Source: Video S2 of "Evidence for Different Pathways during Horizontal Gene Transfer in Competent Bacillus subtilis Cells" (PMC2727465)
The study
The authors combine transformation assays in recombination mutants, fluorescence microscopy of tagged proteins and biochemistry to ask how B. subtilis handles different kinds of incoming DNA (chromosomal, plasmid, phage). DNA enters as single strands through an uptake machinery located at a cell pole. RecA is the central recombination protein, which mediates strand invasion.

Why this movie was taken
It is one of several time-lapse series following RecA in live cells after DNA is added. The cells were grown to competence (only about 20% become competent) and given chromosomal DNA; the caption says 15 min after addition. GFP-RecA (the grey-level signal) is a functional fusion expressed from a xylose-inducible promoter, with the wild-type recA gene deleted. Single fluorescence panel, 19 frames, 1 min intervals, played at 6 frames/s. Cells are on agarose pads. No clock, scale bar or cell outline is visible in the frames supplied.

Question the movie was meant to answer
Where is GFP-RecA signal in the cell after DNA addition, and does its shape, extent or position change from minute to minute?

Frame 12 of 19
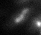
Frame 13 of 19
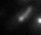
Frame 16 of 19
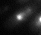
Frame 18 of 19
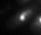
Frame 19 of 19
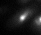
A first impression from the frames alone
End focus moves away from a nearly stationary far patch and comes back: the thread gaps when far apart and curves when close. Seen: from frame 15 to 16 the end focus shifts away from the thread while the faint patch at the old tip stays about where it was, so their separation grows by roughly a fifth (estimated by eye). At that widest separation the thread between them is a stub plus a gap. By frame 18 the focus has moved back, the separation is close to its earlier value, and the arm between them is continuous and curved; it is straight again in frame 19. The neighbouring cell's focus does not make the same excursion, although it is clipped by the field edge. Inference: the thread may act as a compliant link between two separately positioned ends, thinned or tilted when extended and slack when the ends approach. The notes treated the loss, the bend and the focus movement as separate events; this pairing suggests one mechanical cause. One stretch-and-return is thin evidence, and tilt of the whole bundle could mimic it.

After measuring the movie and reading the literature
RecA thread wobble does not show spring behaviour
In one bacterium the bright end of a RecA thread jumped away from the thread's faint far end for a minute and then came close again, but across the paper's movies bends do not follow length and gaps follow it in only one, so this looks like ordinary reshaping or tilting rather than an elastic link.

Not testable here: 3D tracking, and what holds each end. Mechanism is therefore inferred; the movement is seen, once, in one cell.

In competent B. subtilis, RecA gathers where DNA enters the cell and sends out a thread. By frame 15 most of this thread's arm has faded, leaving a bright focus and a weak arm. The first reader saw the focus step away from the far end and return, with a gap at the widest moment and a bend afterwards, and suggested a compliant link.

The step is real. Separation goes 11.9, 15.0, 13.3, 11.3, 13.3 px over frames 15-19, and simpler measures agree. Registration on the cell's haze explains about half a pixel. The gap is a 12% dip in an arm that stays visible, about three noise deviations. The far end is nearly still for the first minute only; by frame 18 it too has drawn back. In frame 17 the arm broadens to about 8 px from 5, as tilt or defocus would do.

The mechanical reading does poorly in the same cell. Frames 13 and 14 are about as long as frame 16 but continuous; frames 15 and 18 have similar length but different bend. Most of the arm was lost before the excursion.

In Video S3 the thread opens real gaps and bends. Length does not predict gap depth (rho -0.16, p 0.47); 3 of 9 stretches deepened the gap and 2 of 6 shortenings raised the bend. That test catches strong coupling but only 65% of moderate and 22% of weak coupling.

One result goes the other way. In Video S1, after its thread splits, wider means a deeper gap (rho -0.77, p 0.04; detrended -0.55). I chose that window after looking, bends do not follow length there, and two unlinked pieces sliding apart give the same relation in simulation. The seven late frames of this movie also lean towards coupling, p 0.12. So the full pairing repeats in 0 of 3 other movies, the gap half in 1 of 3.

The paper prints these frames in Figure 2C right and describes threads that change shape every minute, split, grow and shrink, with retraction or bleaching unresolved after minute 15. Later work describes ATPase-dependent remodelling within 20 s and thin, flexible E. coli filaments.

I conclude that this is most likely one ordinary remodelling episode with some tilt. Single-plane images a minute apart, rescaled per frame, cannot exclude a weak elastic component.

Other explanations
Tilt or focus change projecting a 3D thread differently: about 25% as main cause, and probably contributing. For: arm width rises from about 5 px (frames 13-14) to 6-7 (15-16) and up to 8 (17), and the far patch vanishes in 17; no z-stack is mentioned in the Methods passage read. Against: the focus stays compact in 16 (sigma 2.0). Untested directly. || Compliant link between two separately held ends: about 7%. For: the 15-16-18 sequence, n=1, plus the S1 and S2 statistics given above. Against: frames 13-14, frames 15 against 18, and S3. || Two separate RecA pieces moving independently, with no link: about 5% here, but the simplest account of S1 after its split; in frame 16 the arm stays visible between the ends. || Cell or stage drift: under 5% for the 15-16 step (about 0.5 px of a 2.8 px focus move); larger, about (1, 1.5) px, at 17-18. || Bleaching: cannot cause a reversible widening but could explain the lasting arm loss; arm flux relative to haze fell from 185 to 74 between frames 14 and 15, before the excursion, and the authors leave retraction or bleaching open. || Noise: rejected for the separation change; the dip is about 3 sd; the bow shape is less secure.

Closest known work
Nearest: PMC2727465 (opened): same cell and frames; thread splitting, growth, shrinkage and minute-scale shape change reported. Left over as new: only the one unremarked 15-16-18 excursion, without a supported mechanism. PMC9769622 (opened, passages): B. subtilis RecA threads at double-strand breaks extend, retract and remodel within 20 s, dependent on ATPase activity; different trigger, explained by binding and unbinding. PMC8443446 (opened, passages): E. coli RecA filaments are thin, flexible, dynamic over tens of seconds and extend through the cell; no spring-like end-to-end relation in the passages read. PMC6028544 (abstract only): E. coli RecA bundle after a break. PMC2171471 and PMC3925069 could not be opened.

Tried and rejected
First local Gaussian fit with a sloping background failed; replaced by a bounded constant-background fit and a focus-plus-rod model. Frame differences in a check were wrong through uint8 wrap and are not used. Half-shoulder tips in frames 17-19 of a check ran off the thread and are not used. The S2 whole-movie length-dip correlation (rho -0.81, one-minute differences -0.72) points the spring way but is not used: dips are 0.87-1.0 throughout and a short thread cannot resolve a dip. S2 whole-movie length-bow is positive (0.71), opposite to the slack prediction. The S3 Mann-Whitney result (continuous frames longer than gapped, 26.2 against 24.9 px, nominal p 0.04) ignores serial correlation; the circular test for the same window without blurred frames is null (rho 0.25, p 0.31), so I no longer lean on it. S4 right statistics after frame 18 mixed two cells and were discarded; frames 2-18 give length-bow rho 0.18, p 0.50. S4 top-left was not used because a bright neighbour enters its region; for the record, its length-dip was -0.43. Of the refuting tests named by the first reader, 3D tracking and pole/nucleoid labels could not be run.

